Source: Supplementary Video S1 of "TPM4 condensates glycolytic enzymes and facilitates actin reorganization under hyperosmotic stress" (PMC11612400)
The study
The authors use cultured human cells, purified proteins and mouse kidney sections to ask how cells handle their actin cytoskeleton and energy metabolism when the surrounding medium becomes hyperosmotic. One focus is tropomyosin 4 (TPM4), an actin-binding protein.

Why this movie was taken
It follows TPM4 and actin together, live, in a small region of an MDA-MB-231 cell (human cell line) treated with 100 mM sorbitol to raise osmolarity. The cells were co-transfected with TPM4-AcGFP (green, shows where TPM4 is) and LifeAct-mScarlet (magenta, labels actin filaments). There is a single merged panel, a narrow upright crop of 67 by 127 pixels. The caption gives a span of 150 s; with 152 frames this suggests about 1 s per frame, but the interval is not stated, nor is the exact frame at which sorbitol was added. No clock is visible in the frames shown. Scale bar 2 µm.

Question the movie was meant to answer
Does the distribution of TPM4 change during sorbitol treatment, and how does it relate in space to the actin filaments over time?

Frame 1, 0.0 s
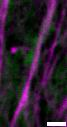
The cell holds its actin in roughly parallel bundles, most likely stress fibres. LifeAct marks one thick bundle crossing the region obliquely, another along the edge, thinner strands beside them, and a compact actin spot with a faint tail that could be an endocytic patch or a short filament cluster. In other work, tropomyosins are coiled-coil dimers that join end to end along actin filaments; TPM4 recruits non-muscle myosin IIA to forming stress fibres (PMC4742800), and its stress-fibre pool recovers faster after bleaching than that of the other stress-fibre tropomyosins (PMC5158027).

Sorbitol outside the cell draws water out, usually within seconds to minutes, concentrating and crowding the cytoplasm. The experiment asks whether TPM4 then redistributes, and whether it does so on filaments or away from them.

TPM4 already decorates the thick bundle: it forms a dim band along the upper stretch, about three to four times brighter than the cytoplasm on either side, and widens into an ill-defined patch on the flank near the actin spot. The lower stretch, where LifeAct is strongest, carries little TPM4, so the band is not simply LifeAct signal leaking through. The rest is weak and diffuse between the bundles, with no sharply bounded TPM4 structures. This looks like the usual filament-bound and soluble pools, but since the time of sorbitol addition is unknown, it may not be a true untreated baseline.

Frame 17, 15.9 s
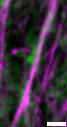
TPM4 is starting to gather locally, both beside the thick actin bundle and on it. Over the first 15 s TPM4 rises by nearly half across the region and LifeAct by about a quarter, with no new structure, as shrinkage or a small focus change could give. Then, from about 14 s, the loose enrichment on the bundle's flank tightens, and by 15.9 s it is a focus under 1 µm across. A second small TPM4 patch appears beside the edge bundle. Even concentration cannot make a focus, so crowding is probably making TPM4 self-associate or bind a local partner, perhaps as an early condensate. Vesicle-like cargo or a focus shift could look similar, and the sharpening is recent, so it has to persist to count.

The focus has little LifeAct of its own, so part of the gain lies next to the filaments. The TPM4 band on the upper bundle brightens over the same 2 s by more than a quarter, against about an eighth for LifeAct there, so filament-associated TPM4 is rising too. The bundles stay intact and aligned, and the nearby actin spot dims only slightly.

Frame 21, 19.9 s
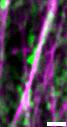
TPM4 is now condensing at several sites at once, at about the pace (roughly 10 s) reported for many other proteins after osmotic shrinkage of mammalian cells (PMC7948973), as expected if water loss has pushed it past a threshold for self-assembly. The focus beside the thick bundle brightens at each step for 4 s without moving, so it probably grows by drawing in nearby soluble TPM4 rather than arriving as a vesicle. A second TPM4 body sharpens just along the bundle, the edge-bundle patch becomes intense, and smaller foci emerge around the lower thick bundle and thinner strands.

The filaments load at the same time: TPM4 on the upper bundle nearly doubles in these 4 s, while LifeAct there rises by a third. The main focus draws out into an arm along the bundle's flank, which suggests that it wets or binds the filaments. LifeAct detail does not sharpen as TPM4 does, so refocusing alone is unlikely, although some gaps darken in both signals, so that darkening cannot be read as TPM4 depletion.

A thin actin strand becomes visible between the actin spot and the main focus, beside the thick bundle, and carries little TPM4; it may have assembled or been brought into focus by shrinkage. The main bundles stay intact and aligned, while the small actin spot fades.

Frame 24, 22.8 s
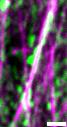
TPM4 continues to build up on the actin bundles as well as in the foci. Over 3 s it covers the upper thick bundle as a nearly continuous stretch reaching past the main focus, and lower down it lines both flanks of the bundle as two parallel streaks. No travelling spots are seen, which suggests that soluble TPM4 is loading onto or wetting filaments already there, with bundle surfaces probably favouring local assembly. LifeAct rises on the same stretch almost as much, so part of this last gain is shared by both labels and is not specific to TPM4.

The foci stay put and mature: the one beside the right-hand strand brightens and gains a clear edge, and the main focus rounds up while keeping its arm on the bundle. That shape fits a deformable condensate held by adhesion to actin, though at this resolution it cannot prove liquidity.

Actin brightens across the whole region, not only on the right-hand strand, as expected if the cell flattens and more filaments enter the focal plane. The lower thick bundle, whose second limb was barely visible before, is now clearly forked, and the small actin spot is clear again, so neither change need mean new assembly.

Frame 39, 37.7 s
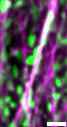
TPM4 assembly is spreading through the cytoplasm between the bundles, so contact with a thick actin bundle does not seem to be required. In the lower-left gap, hazy patches brighten in place and become separate bodies under 1 µm across; TPM4 there nearly doubles over 15 s while LifeAct hardly changes, so this is not general brightening. Others sharpen beside the right-hand strand, and a fainter one emerges between the edge and thick bundles. This in-place growth, starting at different times, fits nucleation from a crowded soluble pool better than vesicle delivery, although thin filaments below detection could still seed these bodies.

Older structures have slowed: the main focus broadens modestly and keeps its arm, and TPM4 on the upper bundle levels off by about 29 s, though near the top of the display range, where further gain would be hard to see. Neighbouring bodies do not visibly fuse, and many are oval along the bundle direction, so the actin meshwork may confine or anchor them.

The thick bundle persists, but LifeAct dims by about a seventh along the upper right-hand strand while the rest of the field holds steady. Filament loss or a local focus change could explain this.

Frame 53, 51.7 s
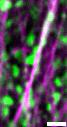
TPM4 bodies can now be seen coalescing, the strongest evidence so far that they are liquid-like condensates. In the lower-left gap, two neighbours touch by about 40 s, join into a bent, elongated body by 43 s, then shorten and thicken into a smooth oval about 1 µm across by 50 s. Relaxation over roughly 7 to 10 s suggests that surface tension is working against a fairly viscous interior. The adjacent hazy TPM4 patch fades meanwhile, perhaps absorbed too. Confinement by actin may slow or limit contact, but it does not prevent fusion.

The body above this pair, left of the thick bundle, nearly doubles in brightness in place while LifeAct there stays low, so growth from soluble TPM4 probably continues alongside fusion. The main focus keeps its angular shape and arm, consistent with adhesion to the bundle resisting rounding.

TPM4 on the lower and upper thick bundle dims slightly from about 48 s, but LifeAct and the field as a whole dim with it. This gives no evidence that filament-associated TPM4 is being drawn into the condensates.

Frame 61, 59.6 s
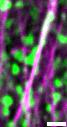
TPM4 condensates are still growing, and growth now brings neighbours into contact. A dim TPM4 body between the LifeAct spots left of the main focus changes little until about 57 s. By 59.6 s it has brightened by more than a third, broadened and met the main focus's flank where the thin actin strand crosses. The body above widens away from the thick bundle, and another swells beyond the bundle at the region's upper right. Both labels brighten slightly across the field at this moment, so a small focus change contributes, but the condensates gain several times more than the actin does; rapid recruitment of soluble TPM4 or arrival from another depth could explain that excess.

In the lower-left gap, the recently fused body rounds further and joins the one below through a narrow waist from about 54 s. That waist persists for several seconds, so contact has not yet become full coalescence. The oval body above also becomes rounder, suggesting that surface tension can overcome actin confinement, at least there.

The main focus stays angular against its bundle, as adhesion would predict. TPM4 on the upper bundle rises and falls with LifeAct, keeping a steady ratio to it, so condensate growth is not visibly stripping TPM4 from that stretch.

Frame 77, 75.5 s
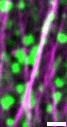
TPM4 condensates are completing fusion and rounding up, which strengthens the case for a liquid-like state. In the lower-left gap, the waist joining the fused body to its neighbour fills to a tapered tail by about 67 s. The tail then shortens, mostly after 70 s, leaving one broader, compact body by 75.5 s. This took roughly 15 s, so surface tension is probably working against a viscous interior or drag from the surrounding actin.

Adhesion to actin also looks reversible. The body above starts with a tail reaching the thick bundle, then withdraws it and becomes nearly round, with a dark gap between. Surface tension has probably overcome a weak attachment there, while the main focus stays angular and spread along its bundle.

The condensate left of the main focus keeps enlarging, and a TPM4 bridge nearly as bright as the bodies now joins the lower parts of the two, with a notch above. The thin actin strand passes through or over this bridge, so it does not prevent contact, although it may slow full coalescence. Around the upper-right condensate LifeAct forms a faint rim, brighter than both its centre and its surroundings, perhaps actin held at the droplet surface. The main bundles and upper-bundle TPM4 persist.

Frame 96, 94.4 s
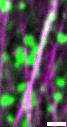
TPM4 condensates are still coarsening, with a small one draining into a larger neighbour. The round body below the condensate left of the main focus touches it by about 78 s, then shrinks and dims as that neighbour lengthens, until only a small bulge remains by 94 s. Higher internal pressure in the smaller droplet could drive this flow, although some loss to the soluble pool or out of focus is possible.

Actin still shapes the outcome. The enlarged condensate stretches alongside the thin actin strand and stays notched there, while the TPM4 bridge to the main focus remains broad and bright beneath the notch. The pair has therefore been joined for some 20 s without rounding into one body, far longer than the lower-left fusions took, so the strand or the main focus's adhesion to its bundle probably holds the shape open. The body above reaches the main focus's arm by about 91 to 94 s, but has not clearly fused.

Near the lower thick bundle, the body that had withdrawn its tail leans back into contact by about 85 s, supporting reversible adhesion. A hazy TPM4 patch beside the edge bundle also compacts late, so assembly probably continues while the main bundles persist.

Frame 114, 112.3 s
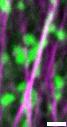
TPM4 on the flank of the upper thick bundle is moving, as a liquid-like layer could. A bead of TPM4 holds its place high on the flank until about 100 s, then loses about half its brightness by 106 s. Over the same seconds a bulge grows from the right flank about 1 µm lower, and it persists to 112 s; a smaller one thickens below it. The bead may have slid or flowed along the bundle, perhaps with added soluble TPM4, although material entering focus could contribute. The TPM4 coat on the bundle itself stays continuous and thins by only about a tenth, with LifeAct nearly unchanged, so this is local rearrangement rather than break-up of the coat into droplets.

The new bulge leans toward the upper-right condensate and a faint TPM4 link joins them from about 105 s, yet that condensate keeps its signal, so it does not seem to be the source. Beside the right-hand strand, one condensate enlarges and lengthens toward its dimming neighbour until they touch. Small condensates near the lower bundles fade without visible contact, which suggests transfer through the soluble pool, or loss of focus. The body above the main focus contacts its arm but remains distinct.

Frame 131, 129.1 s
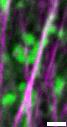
TPM4 is now concentrating into fewer, larger condensates as small ones merge or disappear. Beside the right-hand strand, the lower of the touching pair dims by 118 s, narrows to a tail by about 121 s, and is drawn into one compact oval by 126 s, as expected for liquid-like coalescence.

The main focus and its left neighbour stay joined around the lower part of the thin actin strand as a U-shaped body, but they make no progress toward fusion: the bridge keeps about the same brightness relative to the two bodies, and the notch remains. Liquid bodies this close would be expected to round up, as the pair beside the right-hand strand did in about 10 s, so actin is probably pinning this shape. The left condensate's paler interior could be trapped filaments or uneven packing.

The upper-right condensate loses more than half its signal and shrinks to a thin remnant along an actin strand. The bundle's side bulge gains little, so dissolution or focus loss is as likely as direct transfer. The patch beside the edge bundle also fades, so its earlier compaction did not lead to lasting growth. Both bundle bulges persist while LifeAct stays continuous.

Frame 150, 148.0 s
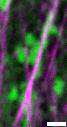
TPM4 condensates remain mobile and deformable late in the response. The large lower-left condensate stretches toward the thick bundle by 132 s, shortens again, then shifts about 0.7 µm in all and turns into a more upright body, roughly parallel to the bundle, by 148 s. It also loses about a fifth of its area in view. Surrounding actin or cytoplasmic flow is probably pushing and squeezing it, although it could also be leaving focus. Its smaller neighbour fades without clear contact, as expected if small droplets lose TPM4 through the soluble pool, though focus loss could look similar.

The left condensate and the main focus stay joined beneath the thin actin strand, with only a slight weakening of the bridge, so this contact has now lasted over a minute without full coalescence. On the other side, the body above broadens its contact with the main focus's arm from about 139 s, but a notch remains.

Most condensates dim gradually, and LifeAct dims with them, so bleaching or focus drift probably accounts for part of it. The upper bundle bulge and the condensate beside the right-hand strand persist next to continuous LifeAct bundles, so TPM4 ends largely in actin-associated condensates without visible stress-fibre collapse.

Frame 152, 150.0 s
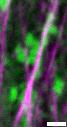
The TPM4 condensates are still deforming when the movie ends, so the system has not settled. Over these 2 s the large lower-left condensate loses its broad lower shoulder and narrows into a slim upright oval. Surface tension alone would round it, so surrounding actin or cytoplasm is probably squeezing it, although partial focus loss could also narrow it.

The other contacts do not visibly change, which fits their slower pace. The body above the main focus keeps the TPM4 neck to its arm that had already broadened, with a notch beside it. The left condensate keeps its dimmer bridge to the main focus beneath the thin actin strand. Neither can be called fused.

TPM4 still overlaps the upper bundle and its side bulge persists, while the LifeAct bundles remain continuous. Over the movie, TPM4 goes from a dim band on the thick bundle plus a diffuse pool to a bright bundle coat and mobile condensates beside and between filaments that largely keep their arrangement.

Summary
Sorbitol draws water out of the cell and crowds its cytoplasm, and TPM4 changes from a dim bundle band plus a diffuse pool to a condensed state. At 0 s TPM4 already decorates the upper thick bundle faintly and is otherwise diffuse. From about 14 to 16 s it gathers beside the bundle, and by 23 s foci have formed and the bundle coat has brightened more than LifeAct has. Bodies then brighten in place between bundles (by 38 s), which fits assembly from the soluble pool. Neighbours fuse and round up over roughly 7 to 15 s (40 to 75 s), as expected of viscous, liquid-like condensates. Later, from about 78 s, small bodies shrink or disappear while some larger ones persist. Flank TPM4 shifts along the upper bundle, with a side bulge from about 105 s, but the coat stays continuous. Condensates still deform at 150 s. Actin probably acts as both adhesive surface and obstacle. The main bundles stay continuous, although finer strands change. LifeAct also brightens across the field between 16 and 24 s, so part of the early gain is shared by both labels, but LifeAct detail does not sharpen as TPM4 detail does.

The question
TPM4 distribution clearly changes: compare 0.0 s with 22.8 and 59.6 s. In space, TPM4 takes three positions: on the upper thick bundle from the start, adhering to bundle flanks, and lying between bundles without visible actin contact. On the upper bundle TPM4 rises from about 0.6 to 1.0 of the LifeAct signal by 22.8 s (in display units, partly saturated), then declines only slightly, while most bright condensates contain little LifeAct signal. At 150.0 s condensates remain beside largely preserved bundles. The movie therefore answers the descriptive question clearly for this region. It only partly explains the relationship: overlapping signals cannot prove binding, fine filaments may go undetected, and without a known addition time or untreated control, it cannot by itself show that sorbitol caused the change.

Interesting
1. TPM4 high on the upper bundle's flank dims by about half between 99 and 106 s while a bulge about 1 µm lower doubles, and the coat on the bundle stays continuous. A liquid-like layer may be flowing along the filaments, or TPM4 may be exchanging through solution. High confidence in the change, low in mechanism. Test with volumetric super-resolution imaging, FRAP and actin-binding mutants.

2. Two condensates joined beneath a thin actin strand keep a bright TPM4 bridge from about 65 s to the end without rounding into one body, whereas other pairs fused in 7 to 15 s. Actin may pin the shape and limit coarsening. Moderate confidence in the lasting bridge, low in the role of the strand. Cut the strand by laser, or lower actin with latrunculin, and measure fusion; latrunculin could also alter nucleation.

3. The second limb of the lower thick bundle is barely visible at 0.0 s but bright by 23 s, and the thin strand near the main focus appears by about 20 s. Shrinkage may have brought these filaments into focus, or they may have assembled or bundled. High confidence in the appearance, low in remodelling. Use fast z-stacks with a volume marker, with and without TPM4 knockdown.

